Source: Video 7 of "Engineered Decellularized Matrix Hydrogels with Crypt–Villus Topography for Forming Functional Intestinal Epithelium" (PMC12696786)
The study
The authors mold hydrogels from decellularized small intestine submucosa modified with norbornene (dSIS-NB), shaped with artificial crypts (pits) and villi (projections), and test how human intestinal cell lines behave on them compared with flat gels and other substrates.

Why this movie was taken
It follows live cells on the shaped gel after seeding. The cells are a co-culture of Caco-2 (intestinal epithelial) and HT29-MTX (mucus-secreting), described in the methods as mixed 9:1 and seeded at 100,000 cells per square cm. Single panel, transmitted light, no fluorescent marker, no drug; the gel is seen from above. Molded villi average about 228 µm across at the base, 99 µm at the tip and 318 µm high, so not all of a villus need be in focus; crypts are smaller (mold pillars 100 to 150 µm wide, crypts about 88 µm deep). The printed clock runs from 00:00 to 90:00, taken as hours:minutes. The legend says 3 h intervals; the number of distinct frames may not match this, so use the clock. The methods say live imaging began 3 h after seeding. Scale bar 100 µm.

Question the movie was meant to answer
How do the number, shape and distribution of the cells change over time on the different parts of a crypt/villus-shaped gel?

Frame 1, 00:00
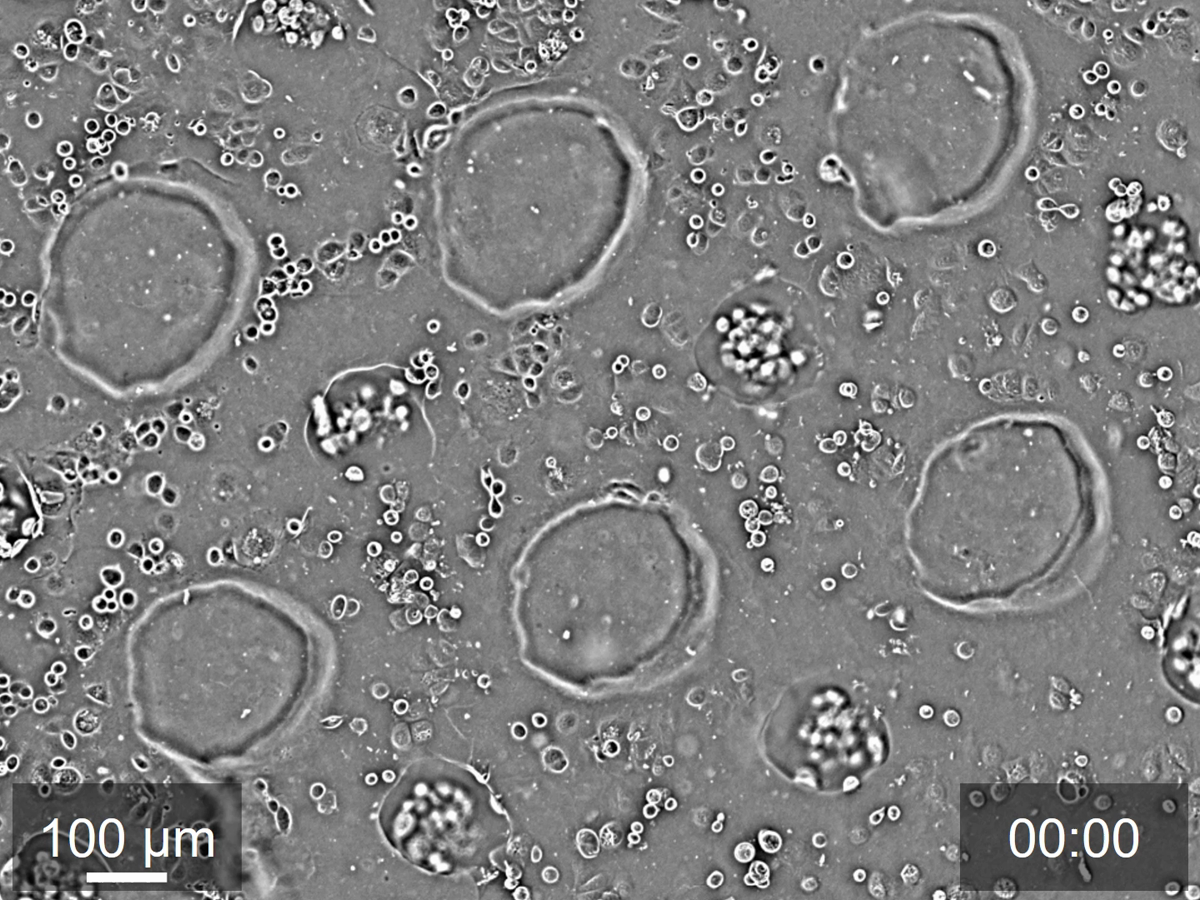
This is a simplified intestinal lining being built from two human cell lines on a gel of decellularized submucosa. Caco-2 cells, the majority, can grip matrix through integrins, spread, divide, and join through E-cadherin and tight junctions into a polarized absorptive sheet; HT29-MTX cells add mucus secretion. Without labels, the two cannot be told apart here. In the gut, stem cells in crypts supply cells that move up villi and are shed near the tips. These colon cancer-derived lines lack that organized hierarchy, so the experiment asks how far gel shape alone influences where cells settle, multiply and spread.

About three hours after seeding, the cells are attaching but have not formed an epithelium. On the flat gel between structures, most are still round, single or in small groups, while a few have flattened into thin, low-contrast shapes, showing that adhesion has begun. The smaller pits, probably crypts, already hold dense clusters of rounded cells, blurred because they lie below the focal plane; gravity probably collected them there, rather than any preference for crypts. The larger rings match the width of villus bases and contain almost no sharply focused cells. Their walls and tips lie above this plane, so whether cells have landed there remains open.

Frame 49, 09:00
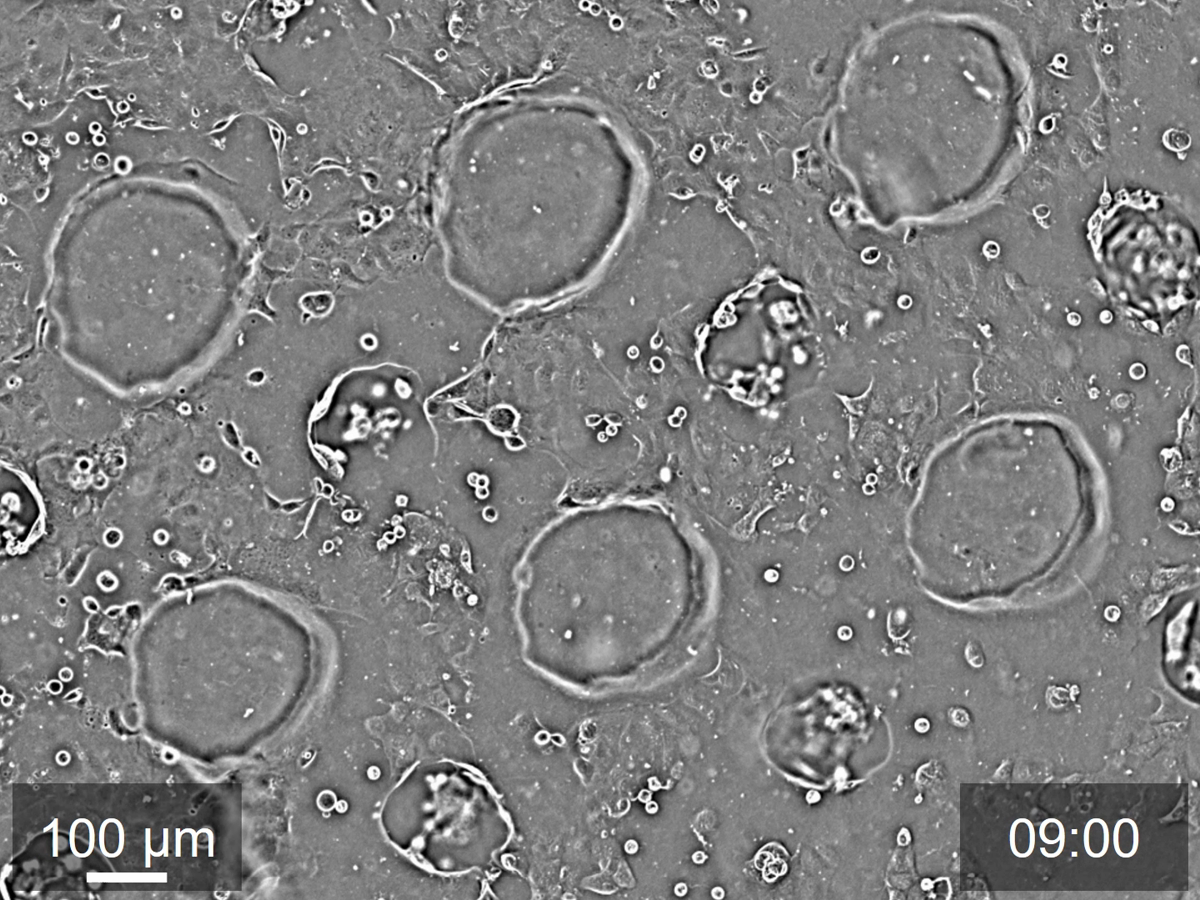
The cells have gone from settling on the gel to gripping it and pulling themselves flat. Many round cells on the flat gel had already spread by 03:00, becoming thin, low-contrast patches, and rounded cells fall to roughly half their starting number by 09:00. This probably reflects integrins binding matrix proteins in the gel while actin pushes the cell edge outward. Fewer round cells therefore mostly means spreading, although some detachment is possible; those still round may be dead, poorly attached or dividing.

Shape-guided arrangement starts together with spreading. Elongated cells already line the left-central crypt's rim and curve along the upper central villus base at 03:00, and more rims and bases gain them by 09:00, probably as cells align with the edges. Within the crypts, separate round cells give way to flatter or merged masses, suggesting adhesion to the walls and to each other. Cells at the rims could have climbed out or arrived from the flat gel; the sampling cannot tell. Coverage remains patchy, with bare gel between groups, so there is no continuous epithelium. The villus interiors show no clear colonization in this focal plane, although a blurred body shifts inside the right villus outline and could be a cell higher up.

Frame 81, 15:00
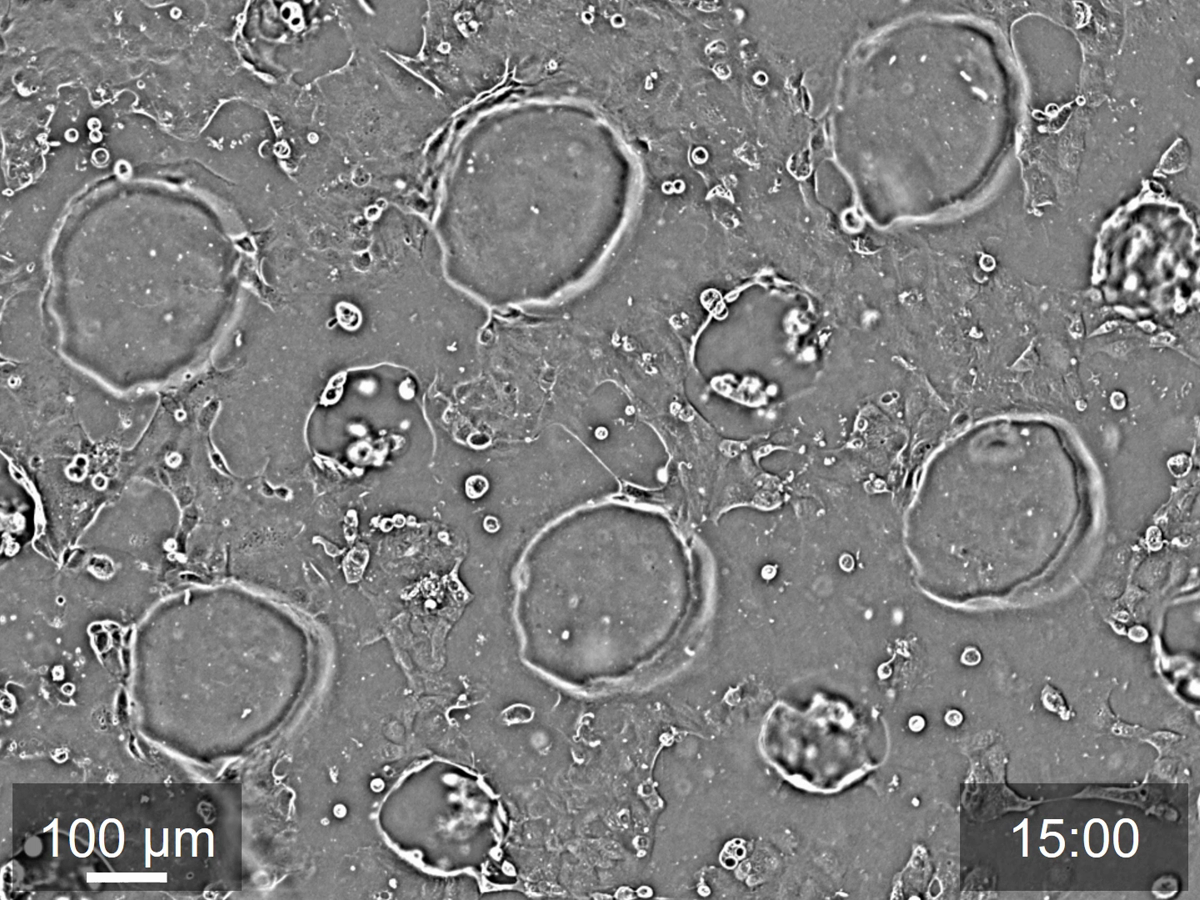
The attached cells are now crawling, regrouping and pulling on one another, so small colonies are taking shape before the gel has filled. Beside the lower-left villus, a ragged group draws into a compact, smooth-edged cluster by 12:00, then flattens against the villus base by 15:00, while neighbouring cells stretch along the same wall. Cadherin contacts and actomyosin tension probably drive this compaction, with the base offering an edge to align with. On the flat gel, thin arcs now bound clear areas between cell groups, as expected if colony edges are pulled taut between anchored points.

In the central crypt, cells leave the middle and gather in clumps at the wall, suggesting they adhere better to the sides and to each other, although some could have left. Groups also extend past the rims of two other crypts, consistent with exchange with the flat gel, direction unresolved. Bare gel remains, and six hours is too short to attribute these changes mainly to division.

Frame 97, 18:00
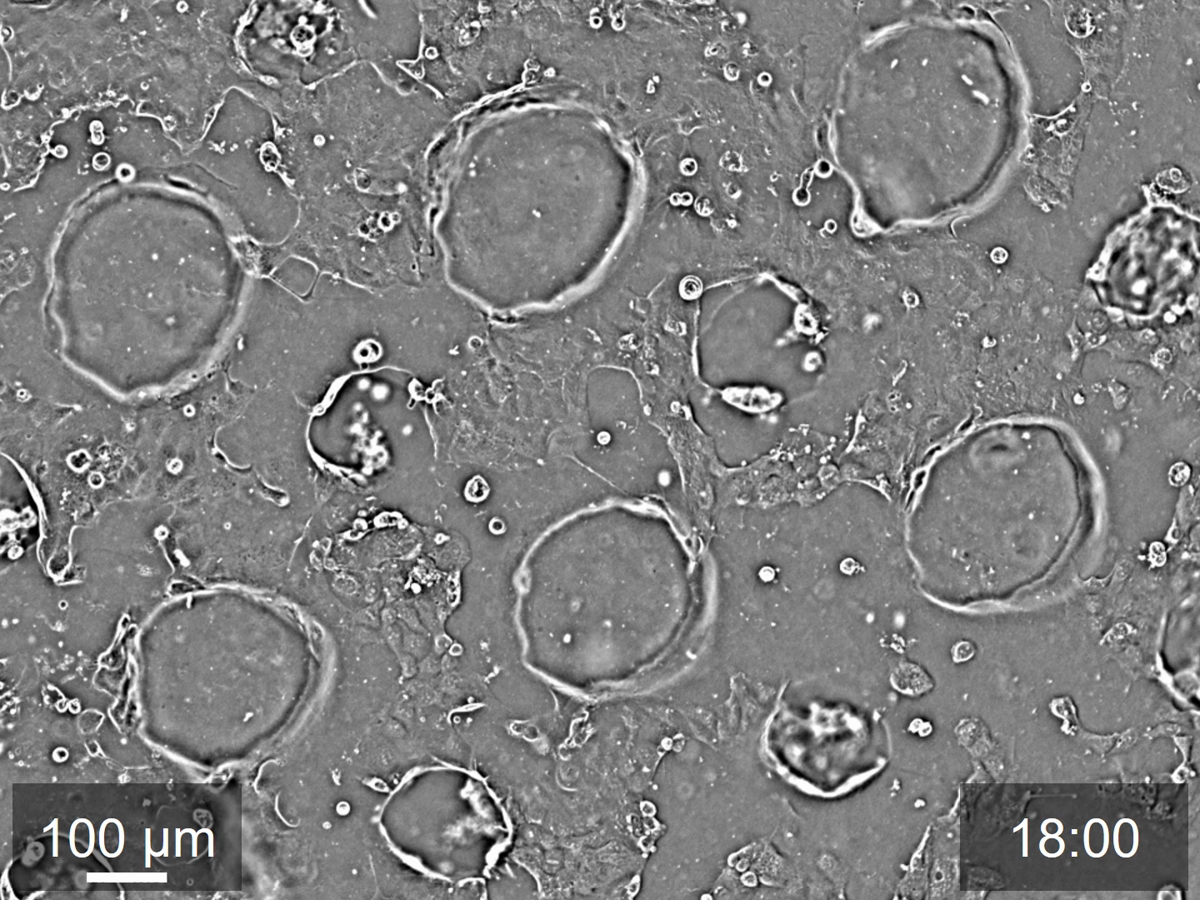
The cells are spreading from compact groups into thin sheets that begin to link neighbouring structures. Between the two central villi, a ragged colony flattens into a broad, low-contrast patch reaching the upper villus base. The arc-bounded clear area beside it narrows as its edge advances. Actin-driven protrusion at the colony margin, with cadherins holding the cells together, probably accounts for this. Earlier I stressed taut edges; here at least one boundary yields to spreading, so tension does not fix these gaps open.

Crypt cells behave differently. In the central crypt, a lumpy wall clump becomes a smooth-edged spindle, consistent with stronger cell–cell adhesion and contraction, while in the crypt to its left, cells at the rim thin into a crescent. Curvature may favour bridging or clumping over flattening, though this is a guess. Several isolated cells remain round in place, probably poorly attached or dead. Villus interiors still show no clear colonization in this plane, and spreading explains the added coverage without requiring division.

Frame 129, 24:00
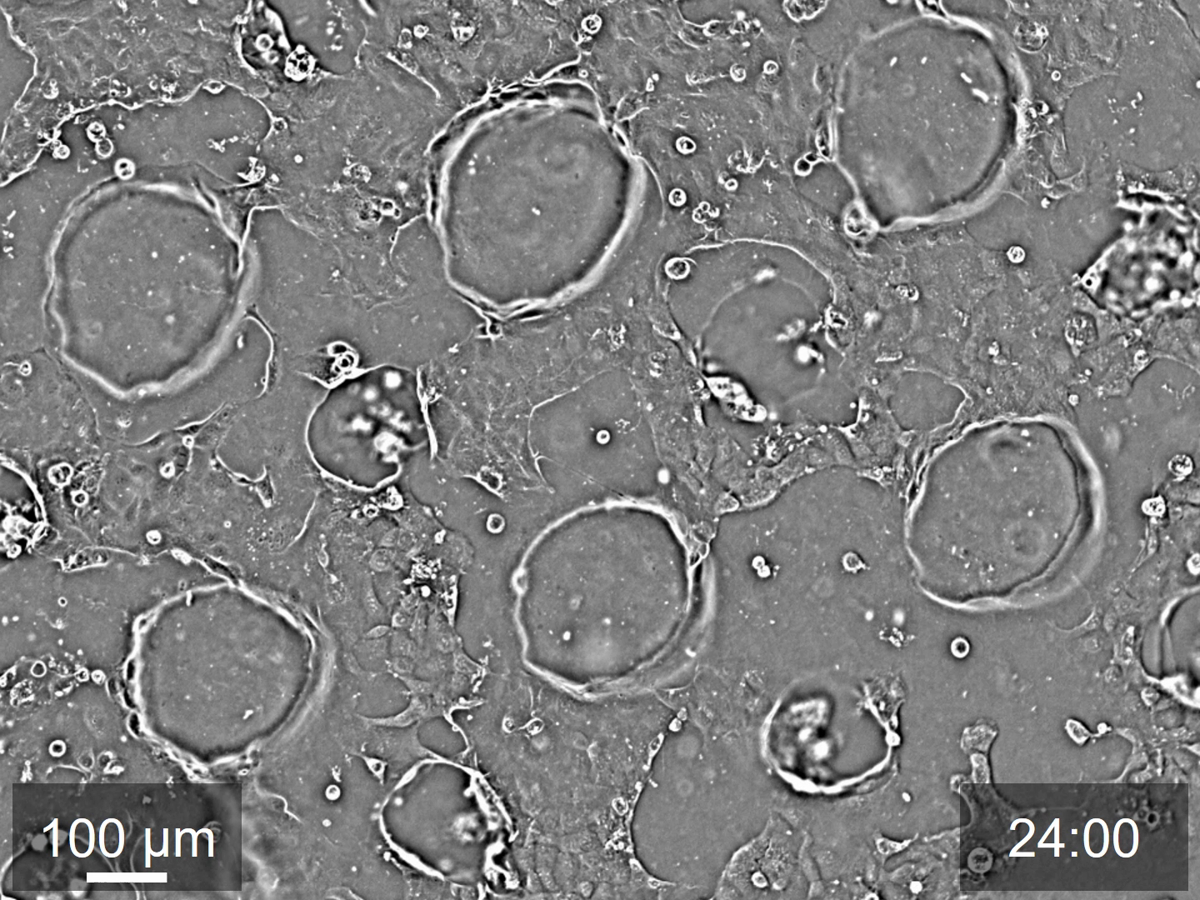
The colonies are now linking across the gel while pulling themselves into tension-bounded sheets. Beside the lower-left villus, ragged cells flatten against the base by 21:00. By 24:00, cells along its upper edge join a strand reaching away over the flat gel, and the neighbouring colony extends toward the crypt below. Another sheet hangs between two villus bases with a smooth, concave edge, as expected when actomyosin pulls between fixed anchors.

The balance can also favour retraction: the clear area between the central villi, which I described as narrowing, has widened, so these edges move both ways.

At the central crypt, the cell edge first follows the rim, then shifts outward as an arc on the flat gel, while the wall clump moves partly over the rim. Outward pull by neighbours probably contributes. In the lower-right crypt, the cell mass compacts and exposes clear space, perhaps after some loss. Villus interiors remain without clear colonization in this plane; any contribution from division is unresolved.

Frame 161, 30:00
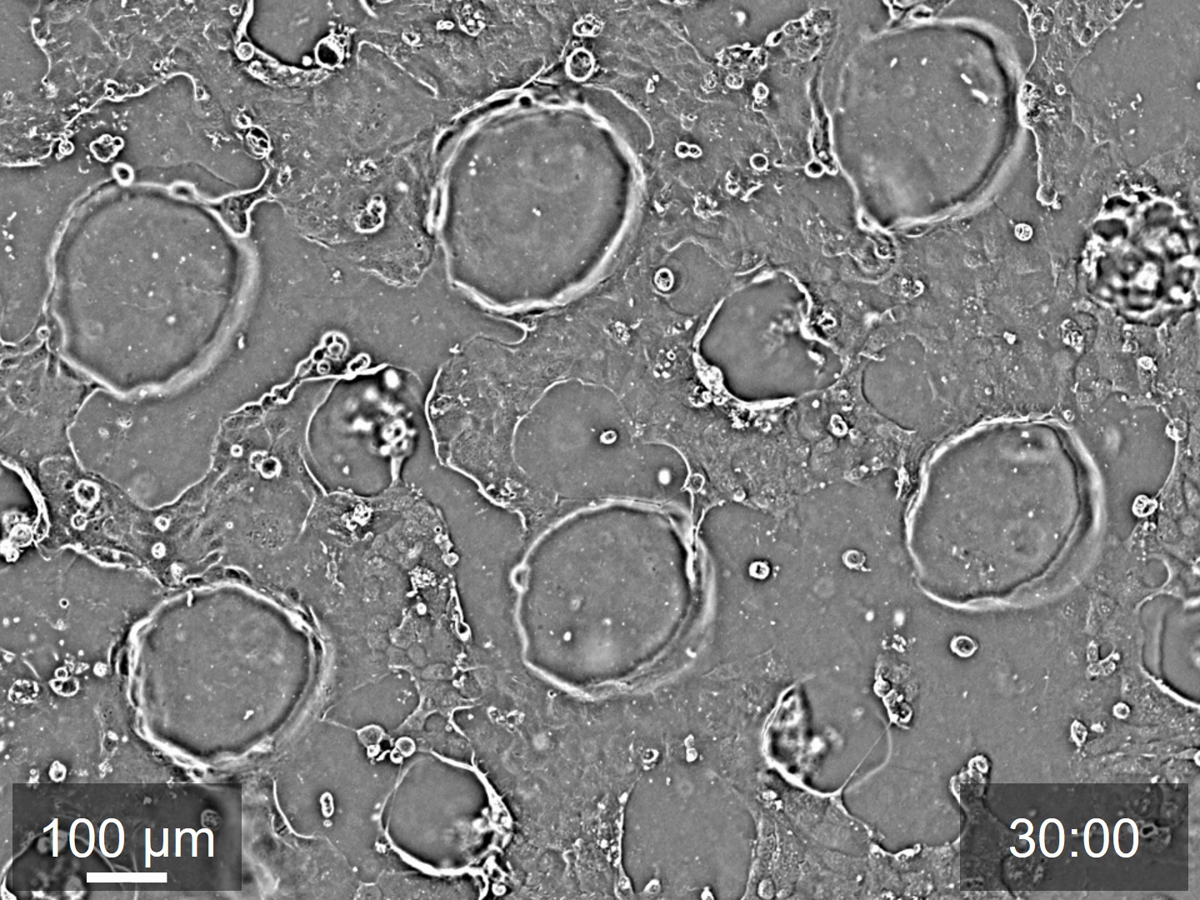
The cells are consolidating scattered colonies into continuous sheets, and their margins still advance in some places and retract in others. Below the lower central villus, a thin sheet crosses bare gel toward the lower-right crypt and closes around a clear pocket. Below the left villus, cells withdraw from gel they had covered, and by 30:00 their edge is one smooth border from crypt to villus base. Actomyosin tension carried across cadherin junctions probably straightens such borders while protrusion drives the advancing ones.

At the central crypt, the outlying arc persists at 27:00, but by 30:00 cells have filled the gel up to the rim, so the outward shift I described was reversible. Crypts diverge further: the right-hand crypt holds a rounded, lumpy cell mass, suggesting cell–cell adhesion outweighs spreading there, while the lower-right mass draws to one wall and rim cells shift outside. Villus interiors look unchanged in this plane. Division may now contribute, but three-hour sampling cannot separate it from spreading.

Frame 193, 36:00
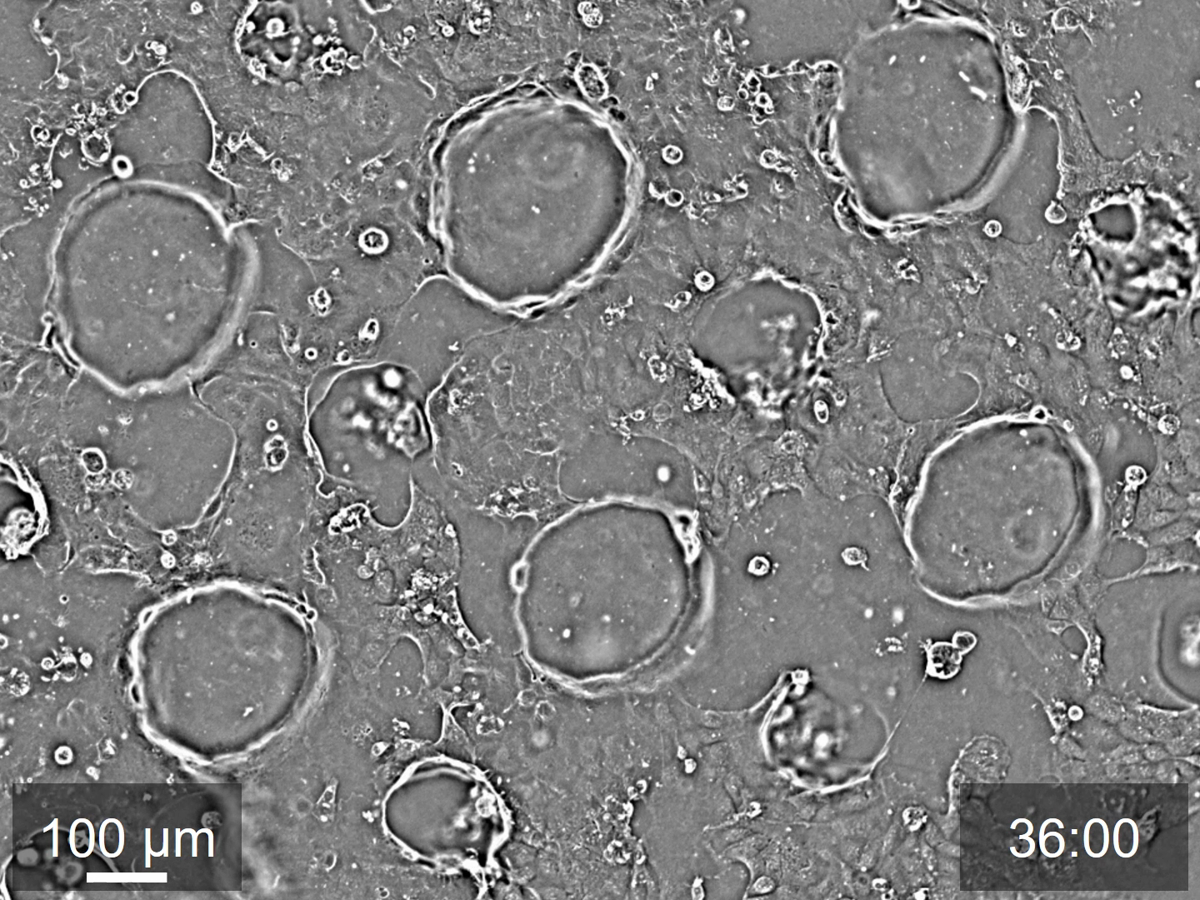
The sheets are now fusing into a nearly connected layer, with open gel reduced mainly to pockets. The lane between the left villus, the left-central crypt and the two central villi narrows by 33:00, and by 36:00 thin cells cross most of it. Advancing margins that meet can probably join through cadherins. The beaded strand at that crypt breaks up as the surrounding cells spread. Closure is not steady: the pocket above the right villus rounds open by 33:00, then a curled edge pushes back in, while broad bare gel persists beside that villus.

Crypt cells remain mobile. The upper-left crypt, largely clear before, now holds a clump, so crypts can refill; the central crypt's mass gathers at its lower wall and blurs, probably reaching deeper. The right-hand crypt's lumps merge around a clear space, either a gap or a lumen. Villus interiors look unchanged in this plane. The broader coverage may include division, but spreading could still explain it.

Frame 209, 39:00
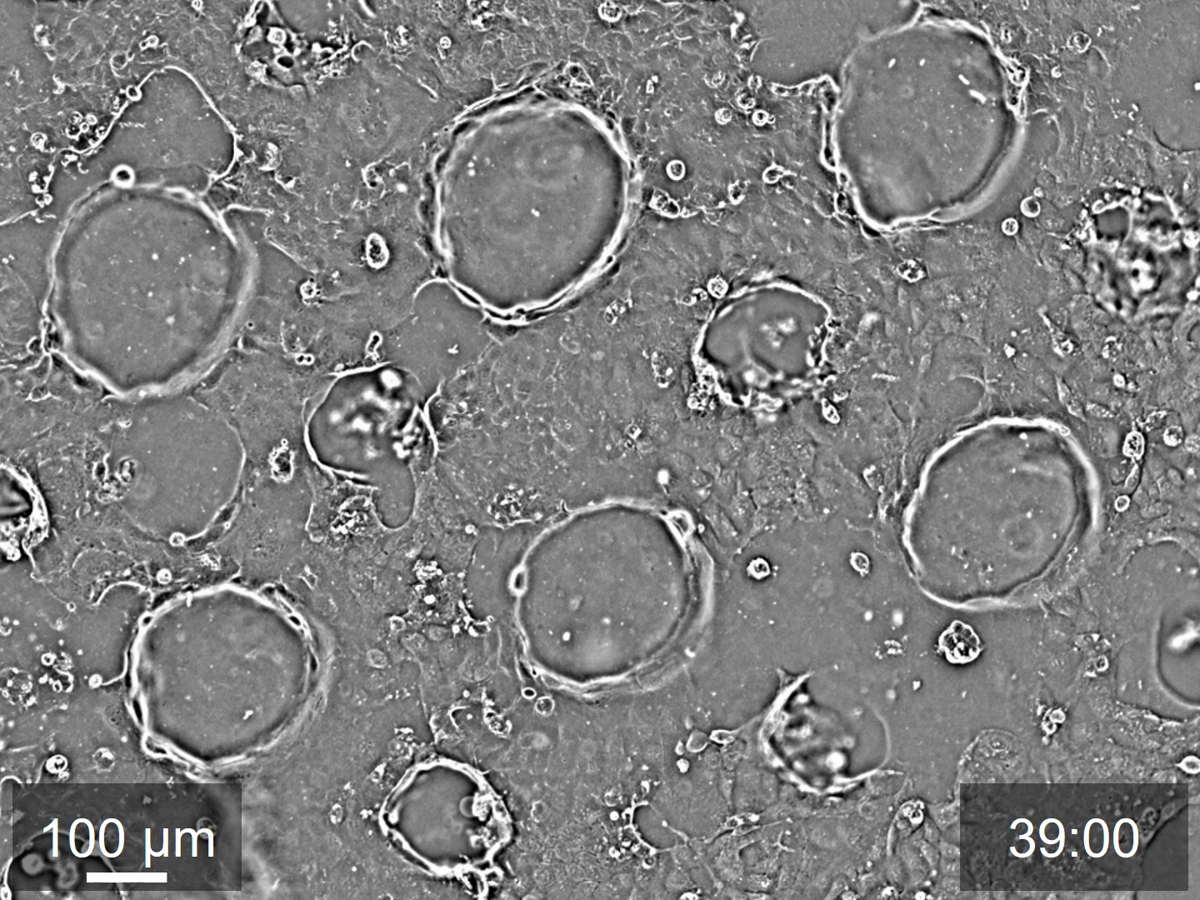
The sheets are now sealing the smaller gaps, most clearly where a villus base borders a pocket. Above the right villus, cells cross most of the clear pocket, leaving a small remnant, and cells also fill the gel on the villus's outer side. The pocket above the lower central villus closes up to the base. Pockets ringed by cells can probably shrink from several sides at once, by protrusion and perhaps by edge contraction. Broad gel between the lower central and right villi stays mostly bare, and the pockets above and below the left villus persist with taut borders, so closure remains local.

On that bare gel, a joined pair becomes one compact, lumpy cluster, consistent with cell–cell adhesion outweighing spreading. In the right-hand crypt, the clear space becomes smaller and less distinct, weakening the case for a stable lumen, though the blur leaves this open. Villus interiors show no clear colonization in this plane.

